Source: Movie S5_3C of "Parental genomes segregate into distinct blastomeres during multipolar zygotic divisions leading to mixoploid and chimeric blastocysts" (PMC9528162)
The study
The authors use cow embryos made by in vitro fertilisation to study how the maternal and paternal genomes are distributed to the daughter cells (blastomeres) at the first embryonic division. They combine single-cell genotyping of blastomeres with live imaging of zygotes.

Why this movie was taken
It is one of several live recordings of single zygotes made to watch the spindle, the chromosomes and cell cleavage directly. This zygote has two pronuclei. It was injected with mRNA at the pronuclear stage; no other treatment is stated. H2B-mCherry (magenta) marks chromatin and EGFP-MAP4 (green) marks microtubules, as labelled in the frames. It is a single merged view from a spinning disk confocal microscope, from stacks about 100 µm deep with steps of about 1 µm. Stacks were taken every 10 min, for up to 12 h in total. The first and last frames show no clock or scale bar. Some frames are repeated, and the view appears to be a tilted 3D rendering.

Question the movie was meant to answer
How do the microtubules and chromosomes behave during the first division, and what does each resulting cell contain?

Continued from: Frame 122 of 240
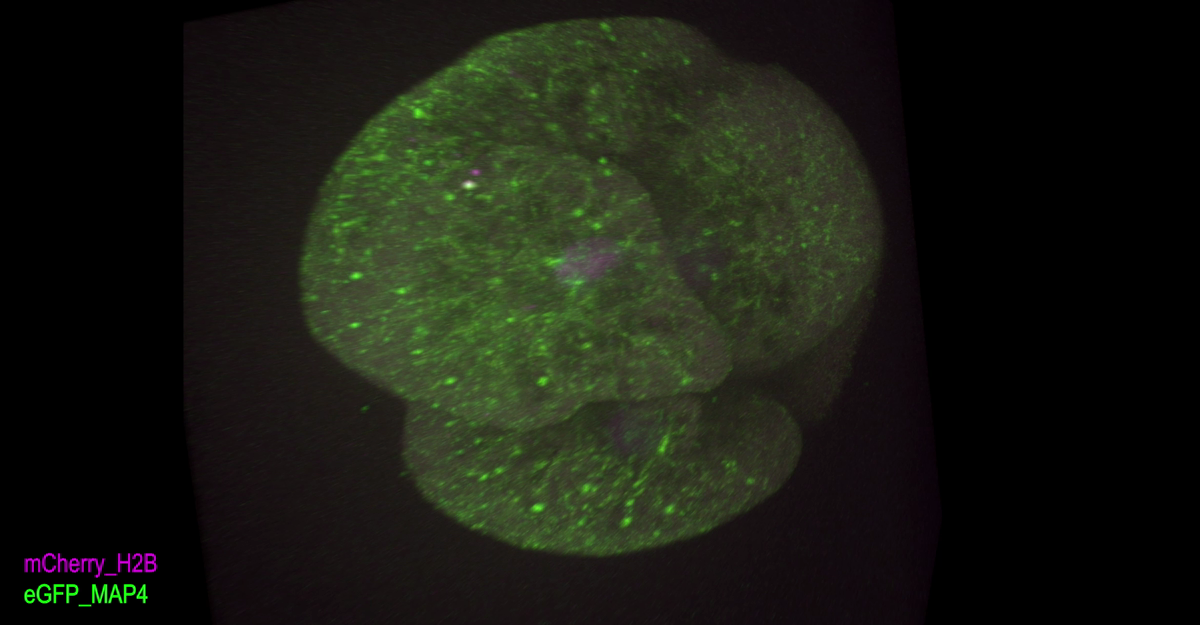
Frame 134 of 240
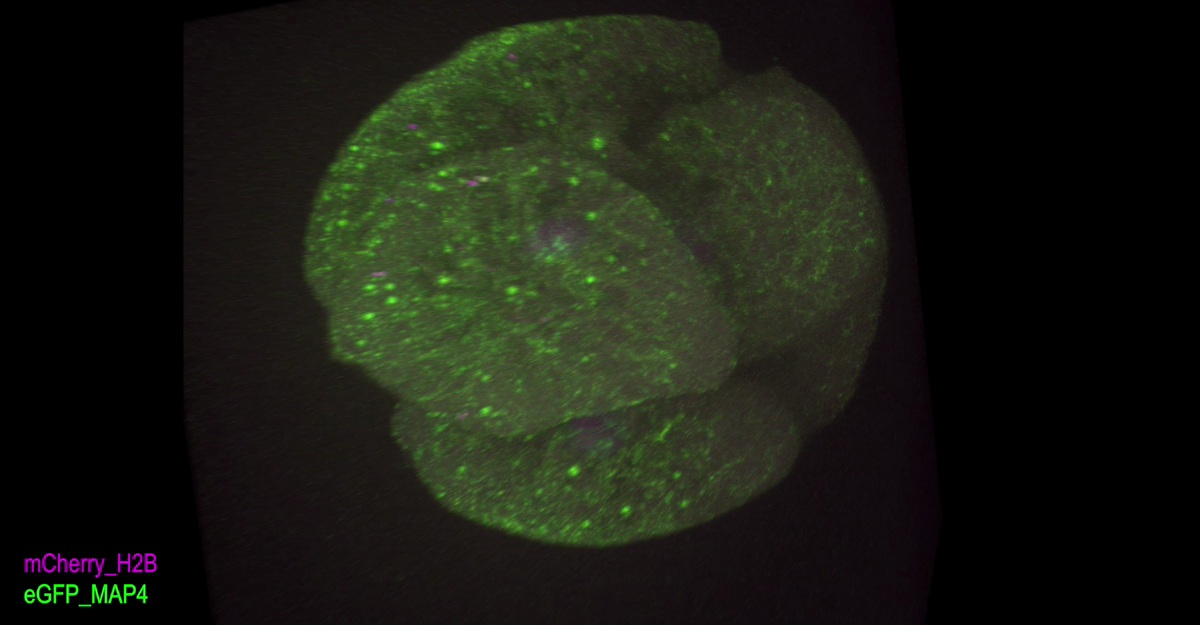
The embryo has moved into interphase with its three-way partition holding, while its surface keeps remodelling. The cleft between the large blastomere and the third cell deepens to a sharp step, and a second step appears on the opposite margin of the large blastomere in the latest 10-min step. The border arching across that blastomere stays distinct, so what I called one cell may be two overlapping lobes. The outer lobe shows no nucleus, but depth could hide one, and cortical contraction could also make the new step.

The nuclei keep their places, the cortical one in its own cell and the outer central one at the third cell's inner edge. The inner nucleus becomes paler and rounder within the outline of the large blastomere, with a small MAP4 cluster against one side, probably a perinuclear organising site; which of the overlapping cells owns it is not settled. The straight fibres beside the cortical nucleus mostly give way to shorter ones, and the third cell keeps its fine mesh.

More small H2B spots are visible in the large blastomere, mostly far from its nucleus-like body. Similar spots lay near this cortex before mitosis, so reporter aggregates are more likely than micronuclei for at least some. The pale body behind the third cell now shows some MAP4 texture, favouring cytoplasm of a fragment or cell over a polar body.

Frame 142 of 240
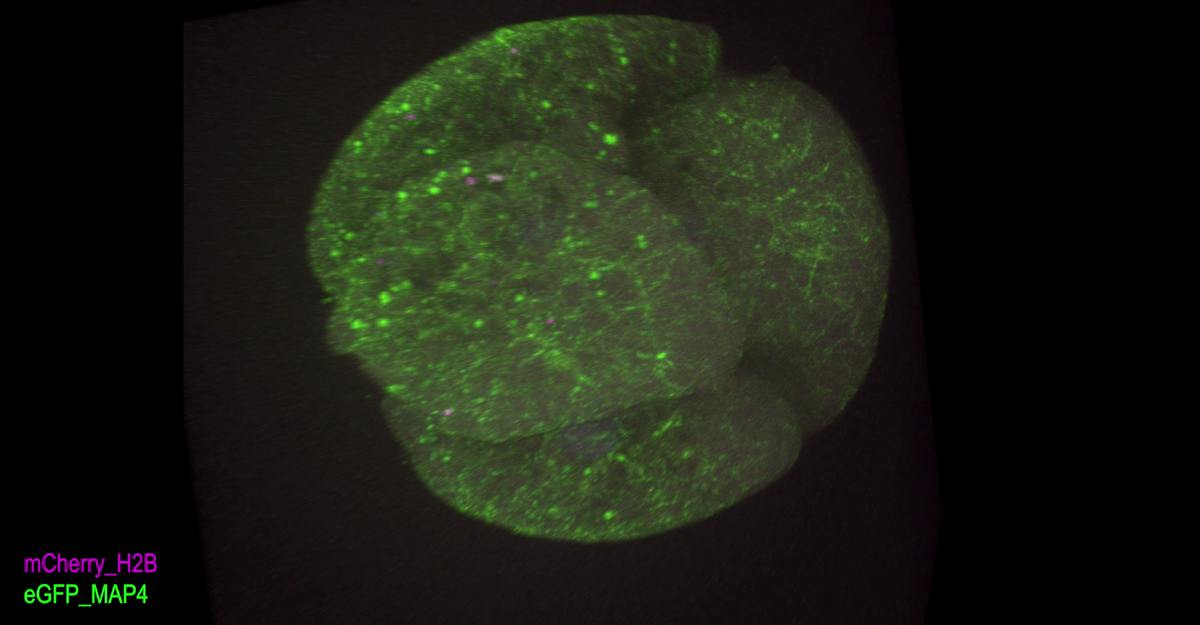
The blastomeres hold their partition and settle further into interphase, mainly by rebuilding their microtubules in a single 10-min step. In the third cell, the fine mesh gives way to longer, brighter MAP4 fibres, several meeting in a loose star near the outer cortex, so an organising site is probably active there, away from its faint nucleus. The pale body behind this cell brightens and loses its border with it, so it was probably a deeper part of the third cell rather than a fragment. The large blastomere also gains longer fibres.

The inner nucleus disappears almost to background together with the small MAP4 cluster beside it, in that same step. Losing both markers at once fits the nucleus moving deeper, beneath the large blastomere's cytoplasm, better than chromatin decondensing, and it gives no evidence that the organising site was taken down. The cortical nucleus also pales slightly, while the small H2B spots stay compact and bright, one still coinciding with MAP4, which keeps aggregates plausible.

The clefts barely move, and the outer lobe of the large blastomere still shows no nucleus.

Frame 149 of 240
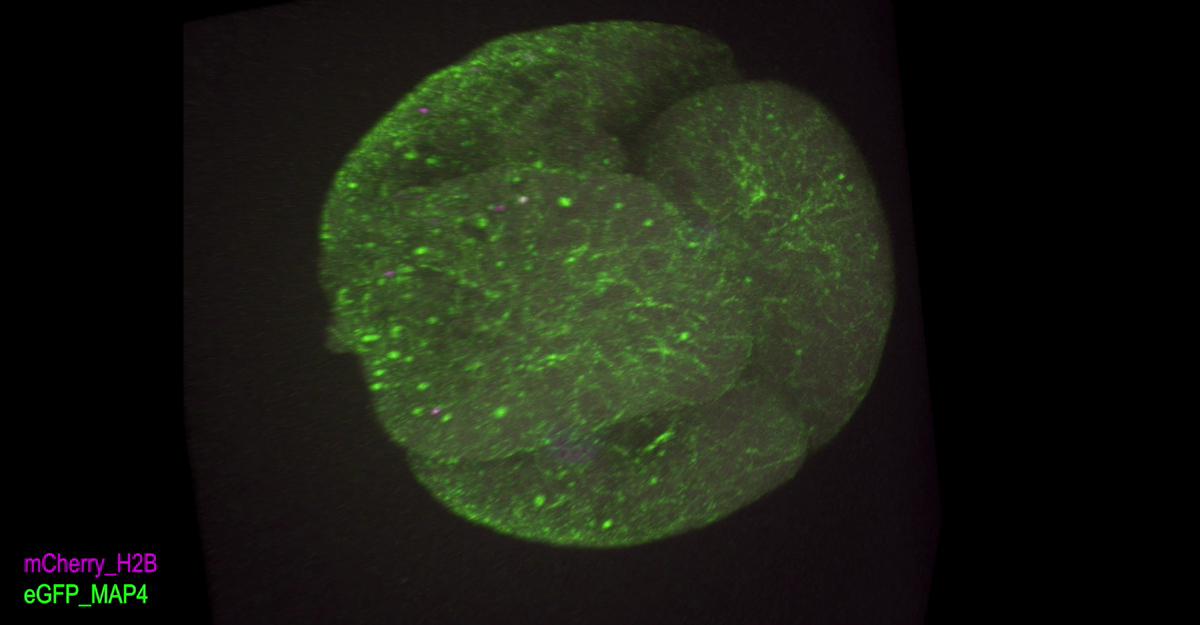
The three-cell embryo remains in interphase, and its blastomeres are settling against each other without any new division. Over two 10-min steps the third cell rounds further, while the dark gap separating it from the large blastomere narrows. Newly divided blastomeres often relax and flatten together like this, though cell rotation could also close the gap in this view.

The third cell's loose star condenses into a brighter MAP4 focus with fibres spreading from it, which strengthens the case for an active organising site. A faint H2B patch is again visible at that cell's inner edge, well away from the focus and where the outer central nucleus was last seen, supporting my reading that this cell received it.

The cortical nucleus persists beside a short MAP4 bundle, but the inner nucleus is no longer distinguishable, probably because it lies deeper. Several small H2B spots remain visible as they shift within the large blastomere, still either micronuclei or aggregates. A small rounded lobe now shows between that blastomere's two lobes, perhaps a cytoplasmic fragment.

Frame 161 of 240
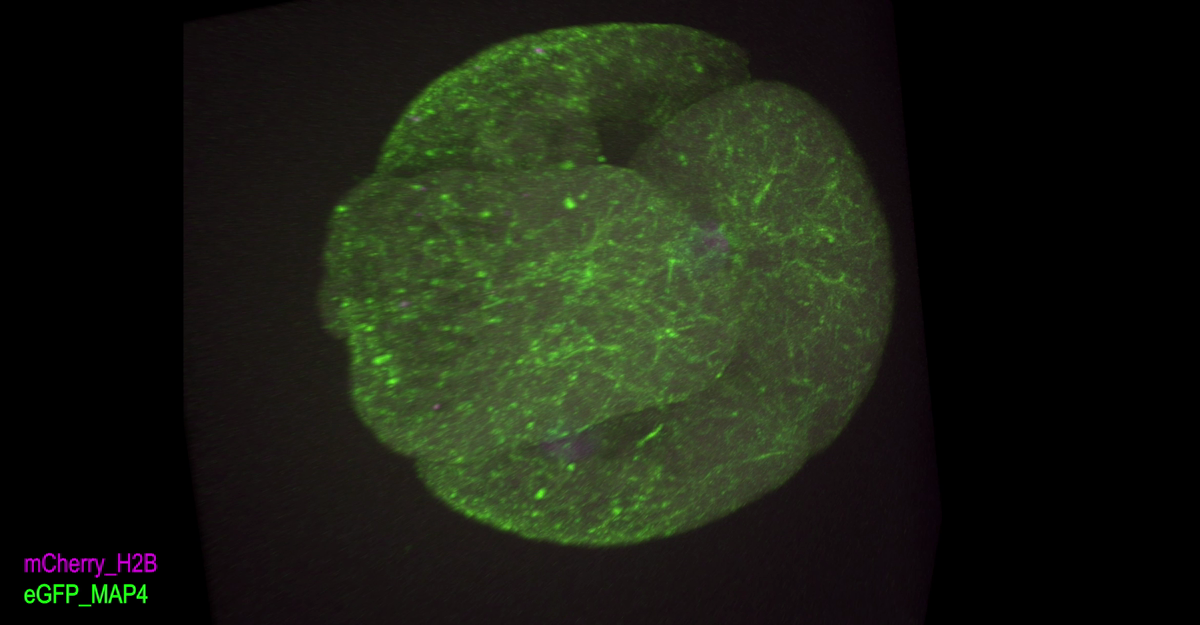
The embryo is separating what I called the large blastomere into two bodies, so there may be a fourth compartment. In the last 10-min step, the border arching across it reaches the outer margin as a sharp cleft, and a dark gap opens where its two lobes meet the third cell. This is probably late furrow completion, or rounding of lobes already divided beneath the overlap. The outer lobe shows small H2B spots but no nucleus. It may be a separate anucleate body, or it may be joined to another cell out of sight beneath the central lobe, so surface clefts alone do not give the cell number.

The third cell's MAP4 focus disperses into scattered bundles within one step, so that organising site was transient or moved deeper. The H2B patch at its inner edge brightens with fibres around it. Because it lies on the border with the central lobe, which shows no nucleus of its own, I am less sure which cell owns it. The cortical nucleus keeps its place beside its short MAP4 bundle.

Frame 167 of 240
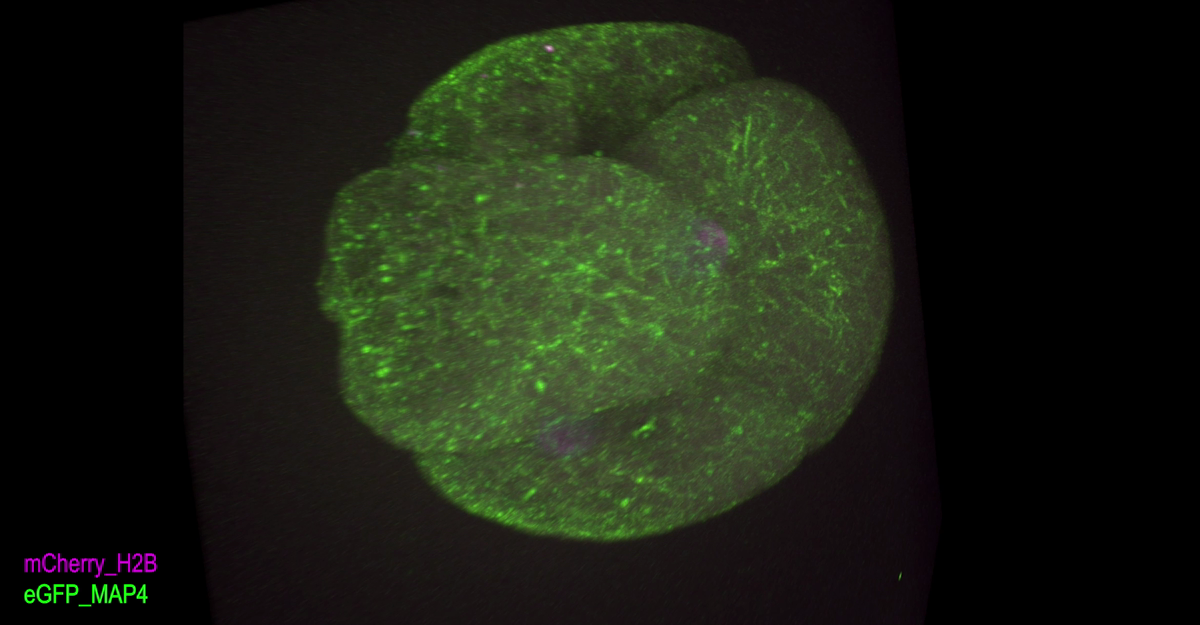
The embryo stays in interphase while its bodies keep rounding apart, all in one 10-min step. The outer lobe draws in from the margin it shared with the central lobe, so the cleft there widens and a small fragment sits in it. The gap facing the third cell becomes narrower at the same time. This fits rounding or pivoting of an already separated body better than a furrow still cutting inward.

H2B on the border between the central lobe and third cell becomes brighter and better defined, with a faint haze extending toward the central lobe. It is probably a nucleus rising into view or gathering reporter; its owner remains uncertain.

The central lobe's longer bundles break up into scattered short fibres, while the third cell gathers new straight ones, so each compartment seems to remodel its microtubules independently. The cortical nucleus holds its place as its neighbouring bundle shortens. Two small H2B spots in the central lobe disappear or fade while the outer lobe's brightest persists, although depth could hide them.

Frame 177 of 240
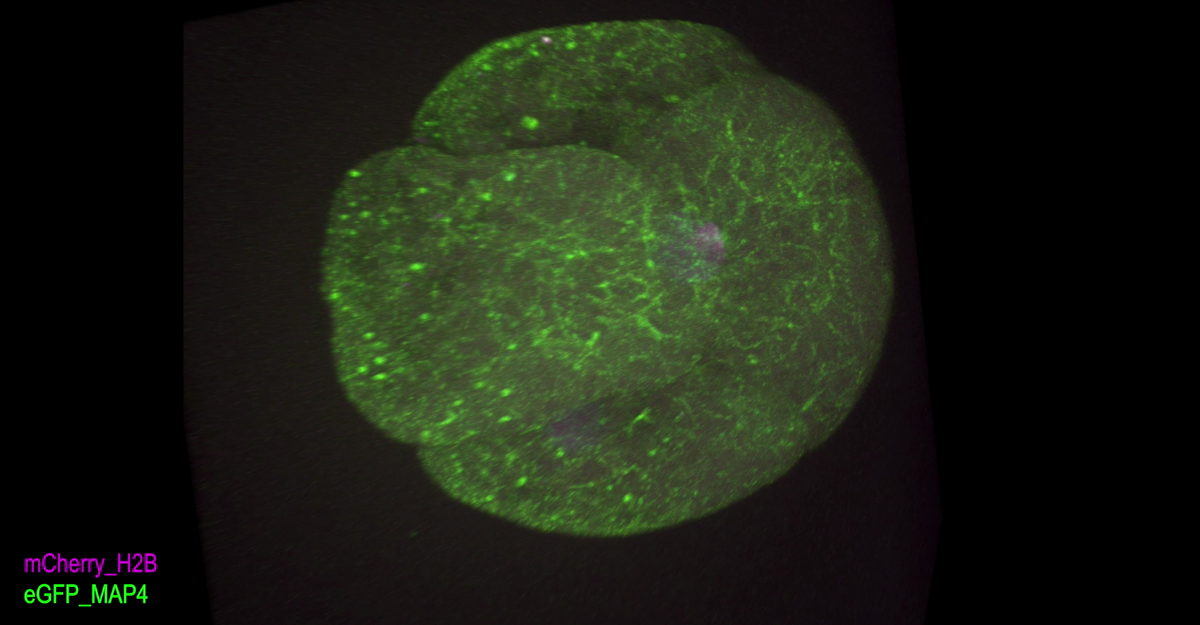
The blastomeres stay in interphase and press together, and nearly all the change falls in one 10-min step. The central lobe's uneven free edge smooths into a rounder outline, while the third cell comes up against the outer lobe and their gap narrows. Relaxing cortical tension and growing cell contact could explain this, though rotation remains possible.

The H2B at the border between the central lobe and third cell now looks like two parts: a compact, brighter patch and a larger, paler round body on the central-lobe side. They could be two neighbouring nuclei, the paler one being the central lobe's missing nucleus, or one nucleus with uneven chromatin. Thick, branching MAP4 bundles gather beside this body, and the third cell's straight bundles give way to longer, wavy fibres, so microtubules are remodelling without forming a spindle.

The cortical nucleus broadens and pales, probably swelling further. The outer lobe keeps its bright H2B spot but still shows no nucleus.

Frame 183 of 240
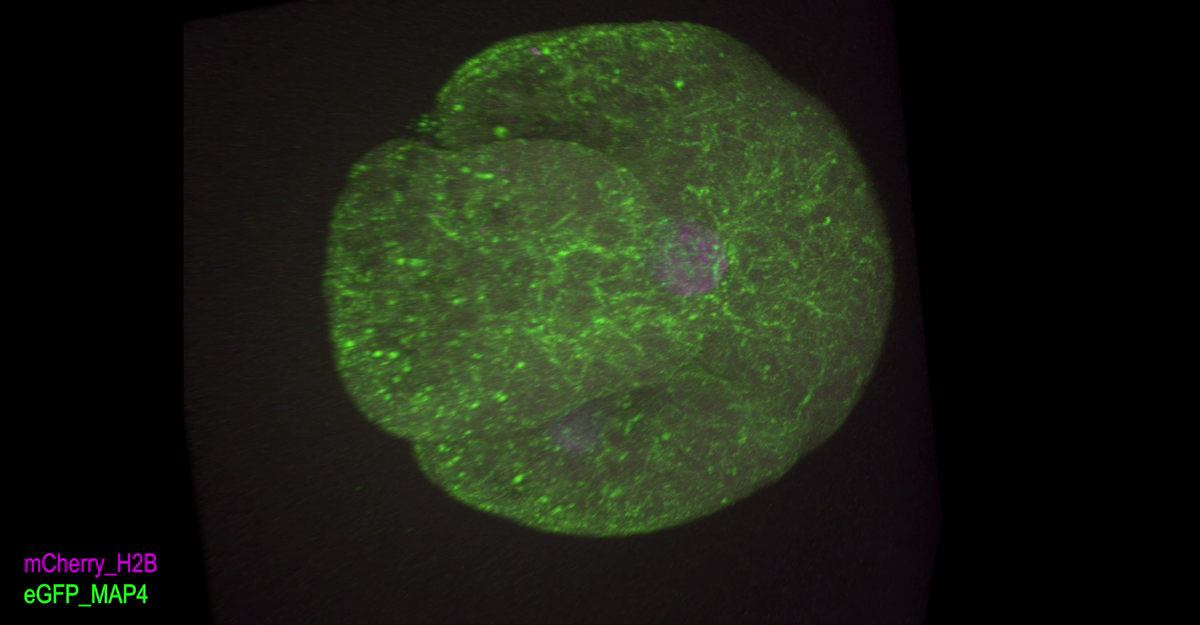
The embryo stays in interphase, and within one 10-min step the H2B at the border between the central lobe and third cell resolves into a single large, round nucleus. Its patchy chromatin fills a clear outline, as in a decondensed interphase nucleus, so the two parts I described were more likely one unevenly marked nucleus than two neighbours, although two overlapping in depth are not excluded. So large a change probably reflects the nucleus turning or moving into view, more than swelling.

MAP4 fibres now line and partly cross this nucleus on its third-cell side and spread into that cell's fine network, favouring ownership by the third cell. The central lobe would then still lack a visible nucleus. Its thick bundles loosen into a denser mesh of short fibres, so microtubule remodelling continues without a spindle.

The outer lobe draws back from the cleft, exposing a cluster of MAP4 dots, perhaps a fragment, while its margin with the third cell smooths, suggesting closer contact. The cortical nucleus keeps its place.

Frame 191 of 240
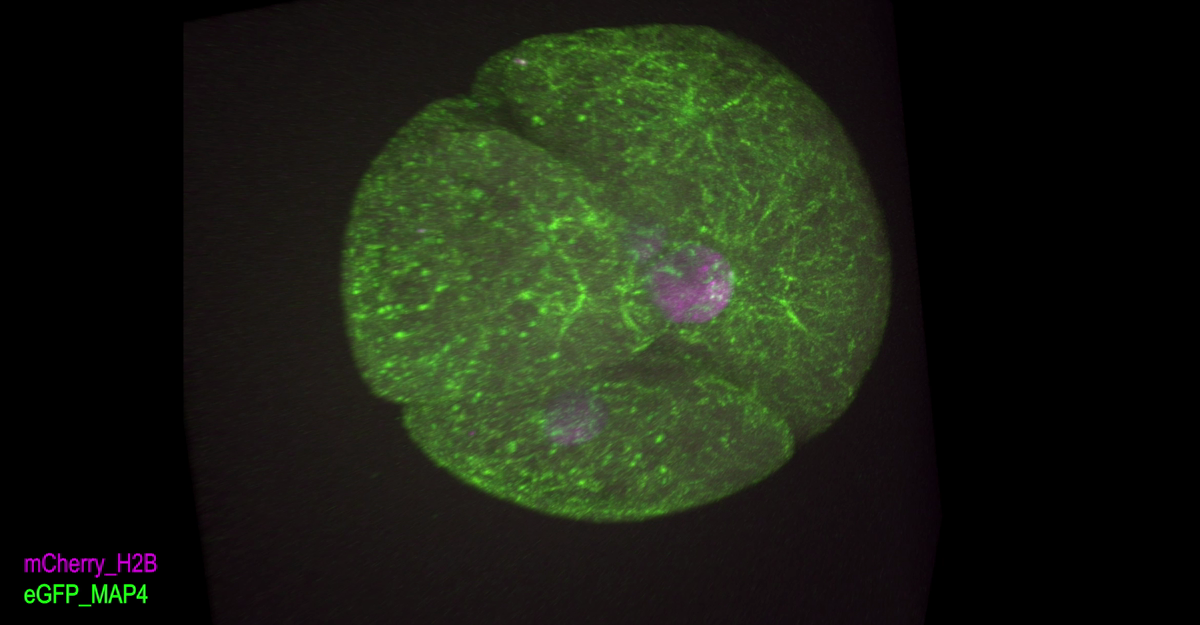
The embryo stays in interphase, and in the first 10-min step it appears to shift in view, so its nuclei show more clearly. Cytoplasmic signal in both markers dims across the whole embryo in that step, so this is not microtubule loss. The large nucleus at the inner border nevertheless keeps its H2B signal, so it stands out at about two and a half times its surroundings instead of one and a half, and the cortical nucleus gains contrast too. Both changing together fits the embryo turning or moving nearer the focus better than chromatin change. A paler H2B body appears beside the large nucleus on the central-lobe side, then persists. This revives the two-neighbour reading I had set aside: the paler body could be the central lobe's missing nucleus, a small extra nucleus of the third cell, or the inner central nucleus coming back into view.

A MAP4 focus with radiating fibres sits against the large nucleus on its third-cell side, then looks like a wider array of long fibres, strengthening ownership by that cell.

The cleft between the cortical-nucleus cell and third cell sharpens. The outer lobe now runs smoothly into the third cell without a visible border, and one microtubule network spans both, so it is probably part of that cell. Either the cleft between them was shallow and has relaxed, or an incomplete furrow has regressed; both return the count to three blastomeres.

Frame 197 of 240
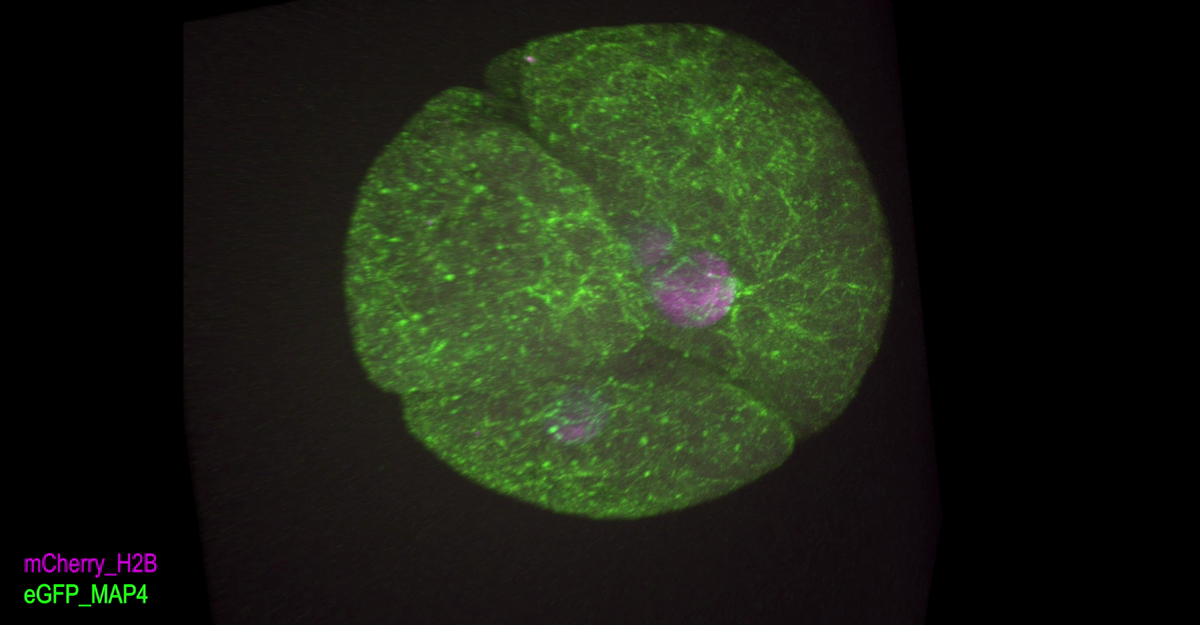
The embryo remains in interphase, and in one 10-min step the central lobe and third cell round apart, showing more clearly which cell owns which nucleus. Their border now runs as a continuous curved edge, and the paler H2B body, rounder and better defined, lies beside the large nucleus on the third-cell side. It is therefore more likely a second nucleus of the third cell than the central lobe's missing one, though overlap in depth could still mislead. If so, the third cell is binucleate, as expected if chromosome sets re-formed nuclei separately, and the central lobe may lack a main nucleus.

A MAP4 focus re-forms against the large nucleus with long fibres radiating outward, so this organising site probably persists and varies in activity or depth. The central lobe's thick bundles shorten into a branched cluster near the border. Bright MAP4 spots gather over the cortical nucleus, whose H2B becomes patchier, but no spindle forms. A small body is exposed in the cleft, probably a cytoplasmic fragment.

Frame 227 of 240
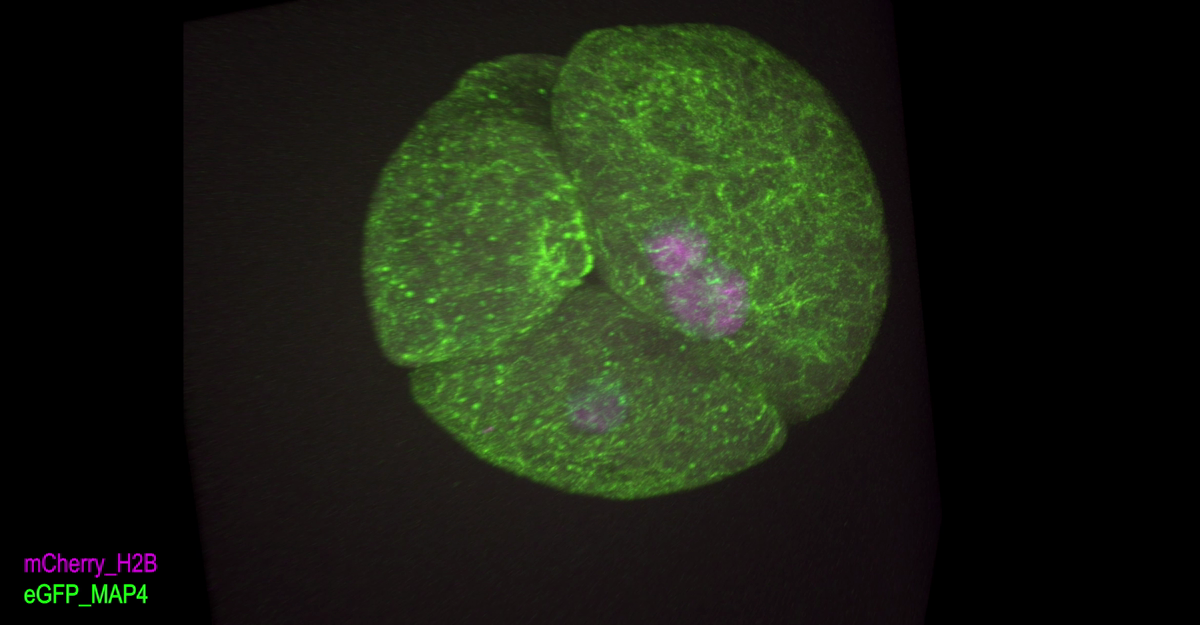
The embryo stays in interphase, and over about five 10-min steps its three blastomeres settle into clearer compartments. As the border between central lobe and third cell sharpens, both H2B-marked nuclei lie inside the third cell, making it very probably binucleate. The smaller nucleus brightens to match its neighbour, while the larger one becomes patchier and lobed. This could reflect turning, depth or chromatin reorganisation, but no spindle forms. The central lobe shows only cytoplasm, so the inner nucleus seen earlier within its outline probably lay in a cell overlapping it in depth; the third cell may hold both former central nuclei.

The central lobe's branched MAP4 cluster first forms thick bundles, then lines the border and condenses into a loop where the three cells meet. Microtubules are probably gathering at cell contacts, perhaps without a nucleus nearby. The third cell's focus disperses early. The spots over the cortical nucleus give way to fine fibres, so they were transient, and that nucleus remains single.

